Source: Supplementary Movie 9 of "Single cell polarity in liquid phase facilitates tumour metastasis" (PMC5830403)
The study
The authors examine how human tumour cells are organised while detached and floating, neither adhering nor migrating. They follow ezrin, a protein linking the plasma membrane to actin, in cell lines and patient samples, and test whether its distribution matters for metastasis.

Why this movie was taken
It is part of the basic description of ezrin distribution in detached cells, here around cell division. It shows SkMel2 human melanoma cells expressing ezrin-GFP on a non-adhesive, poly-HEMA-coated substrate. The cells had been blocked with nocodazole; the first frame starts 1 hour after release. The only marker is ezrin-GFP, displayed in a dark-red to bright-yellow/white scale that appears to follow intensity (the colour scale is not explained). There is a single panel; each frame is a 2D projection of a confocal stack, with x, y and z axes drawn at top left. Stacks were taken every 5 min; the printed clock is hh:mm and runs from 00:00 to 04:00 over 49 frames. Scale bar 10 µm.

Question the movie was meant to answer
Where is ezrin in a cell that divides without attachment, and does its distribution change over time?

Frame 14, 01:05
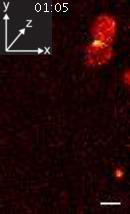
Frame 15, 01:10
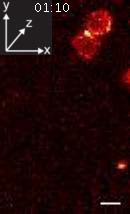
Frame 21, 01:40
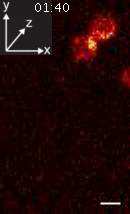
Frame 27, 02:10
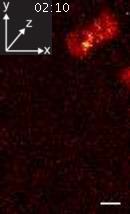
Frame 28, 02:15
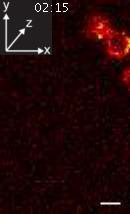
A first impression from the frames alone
The ezrin cap alternates between the junction-facing side and the far end, possibly a pole-to-pole switch. Seen: the main accumulation is near the junction at 01:05-01:10, toward the outer side at 01:15-01:20, at the junction by 01:35-01:40, outer at 01:55, junction at 02:00-02:10, outer at 02:15, junction-facing at 02:20-02:30 and outer at 02:35-02:40. Established: daughters still joined by an intercellular bridge can twist about it, but that twist would not carry a fixed cortical cap from the bridge side to the opposite end. Inference: either ezrin-rich cortex really moves or re-forms at opposite ends, or the bridge was already cut or slack, so that the daughter could roll long before visible separation at 02:55. Both readings matter. A cortical oscillator that switches ends after mitosis would be unexpected for a structure thought of as a pole.

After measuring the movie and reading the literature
Ezrin cap wanders on a paired daughter cell
After one floating melanoma cell divided, the bright ezrin patch on one daughter was seen sometimes facing its sister and sometimes facing away; a similar change occurs in a non-dividing neighbour in another movie, and whether the cell rolls or the patch moves is untested.

Two limits come first. No other movie listed shows a division, so the finding rests on one daughter of one pair. Nothing marks the cell surface or the bridge, so a rolling cell and a moving patch cannot be distinguished.

Within those limits the observation is real. A floating melanoma cell divides and its daughters stay together for over two hours. With both cells fitted in each frame, the cap of the lower daughter lies on the junction side in 11 of 22 frames, the far side in 7 and laterally in 4, changing side 8 times in 21 steps. The counts do not depend on the brightness threshold.

The meaning is open. The two ends are favoured more than chance (p 0.003-0.012), and more than a cap wandering at a similar speed would favour them (p 0.009-0.034), though not more than slower wanders (0.06-0.13). A rhythm near 27 minutes beats simple noise models (p 0.004-0.018) but not the wander (0.11-0.39). Such a wander also changes sides about as often. All of this was tested after the pattern was noticed.

Comparisons mostly make the motion look ordinary. After separation, the free daughters' caps turn a median 51 and 97 degrees per frame, against 43 for the paired one in the image, or 51 relative to its sister; their caps are weaker, so their angles are noisier. In Movie 4 one undivided cell beside a neighbour changes near/far side in 5 of 15 steps, and the neighbour's spot in 4 of 15 while staying mostly near. Against my reading, Movie 4 caps are generally slower: medians of 25-38 degrees per ten minutes. In Movie 13 one attached cell's pole moves from side to top in about a quarter of an hour (by eye).

A furrow remnant may contribute: four frames show signal on both sides. But in 5 of 7 far-side frames no comparable junction patch remains, and in frames 19-20 and 30-31 the patch is inside the lower daughter. Ownership is uncertain in frames 25-26. Tenfold variation in cap signal weakens pure rolling, but the display is not quantitative.

The paper says daughters remained polarised and that few suspended cells have dynamic poles. Figure 2g prints both positions without comment. The nearest other papers opened describe one-way reorientation in epithelial doublets and much faster contraction waves.

Verdict: description confirmed for one cell; cause untested. A wandering pole or rolling daughter is likeliest, and a true pole-to-pole switch about one in ten.

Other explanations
1. True pole-to-pole oscillator or re-formation at opposite ends, about 10% (1 daughter of 1 pair). For: end preference; jumps of 143-172 deg between frames; variable cap amount; rhythm significant against AR(1) and independent directions. Against: rhythm not significant against a wander (p 0.11-0.39); 4 lateral frames; similar near/far changes in an undivided cell; no second pair.

2. Two structures, a furrow-derived junction patch plus a distal pole, about 12%. For: ezrin is at the furrow in frames 5-9, as the paper reports; signal on both sides in frames 20, 22, 32 and 34. Against: in 5 of 7 far-side frames (17, 18, 23, 24, 33) the near side is only 1.3-1.7 times median, so no patch persists; in frames 19-20 and 30-31 the junction-side patch lies inside the lower cell. Frames 16 and 22 have near side 2.4 and 2.7.

3. Wrong ownership or exchange of daughters, about 8%. For: frames 25-26 sit on the border; in frames 32-33 the upper daughter also has a junction-facing cap; the axis jumps 105 deg at 27-28. Against: the lower cell has the higher contrast in 19 of 22 frames. No identity marker, so not excluded for single switches.

4. Noise or compression: rejected as the main cause; several pixels wide and robust to threshold. Weak-cap frames 22, 28 and 29 remain uncertain.

The reader's point that twist about an intact bridge cannot move a cap from near to far is geometrically sound; bridge state is untested.

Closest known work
Nearest, PMC5830403 (source; opened by passages): same cells and movie; reports few suspended cells with dynamic poles and pole reorientation on attachment. Left as new: only the frame-by-frame near/far description for one daughter still paired with its sister.

PMC11609601 (opened by passages): MDCK doublets with inverted polarity that reorients to the contact. Same two-cell geometry; differs in being one-way, by endocytosis, in Matrigel, in fixed cells in the passages read.

PMC8982894 (opened by passages): periodic contraction waves travelling round mouse blastomeres, 80-150 s, persisting in single cells. A cortical oscillator, but contraction rather than an ezrin cap, and far faster.

PMC6933522 (abstract only): CLIC4/CLIC1 with ezrin at furrow and midbody; relevant to rival 2.

From memory, not found by search: merlin/ERM cortical asymmetry, revolving actin clusters in mitosis, membrane-cortex compression waves. Leads only.

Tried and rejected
Bimodality: nominal, post hoc, one cell, weaker against slow wanders (p 0.06-0.13). Periodicity: p 0.018 and 0.004 against AR(1) and 0.004 against independent directions, but 0.11-0.39 against a 3D wander; not claimed. Cap excess as a rolling test: not conserved, inconclusive because the display is colour-mapped and projected. Polar-profile correlation after separation: best r 0.32-0.92 at 10-180 deg shifts; 36 shifts were searched and the cap dominates, so it cannot separate rolling from relocation. Movie 4 automatic tracking gave fragments, median 25 deg per 10 min, slower than Movie 9; a template tracker failed and its output is discarded; hand-read centres for two chosen cells over 16 frames were used instead, by one observer.

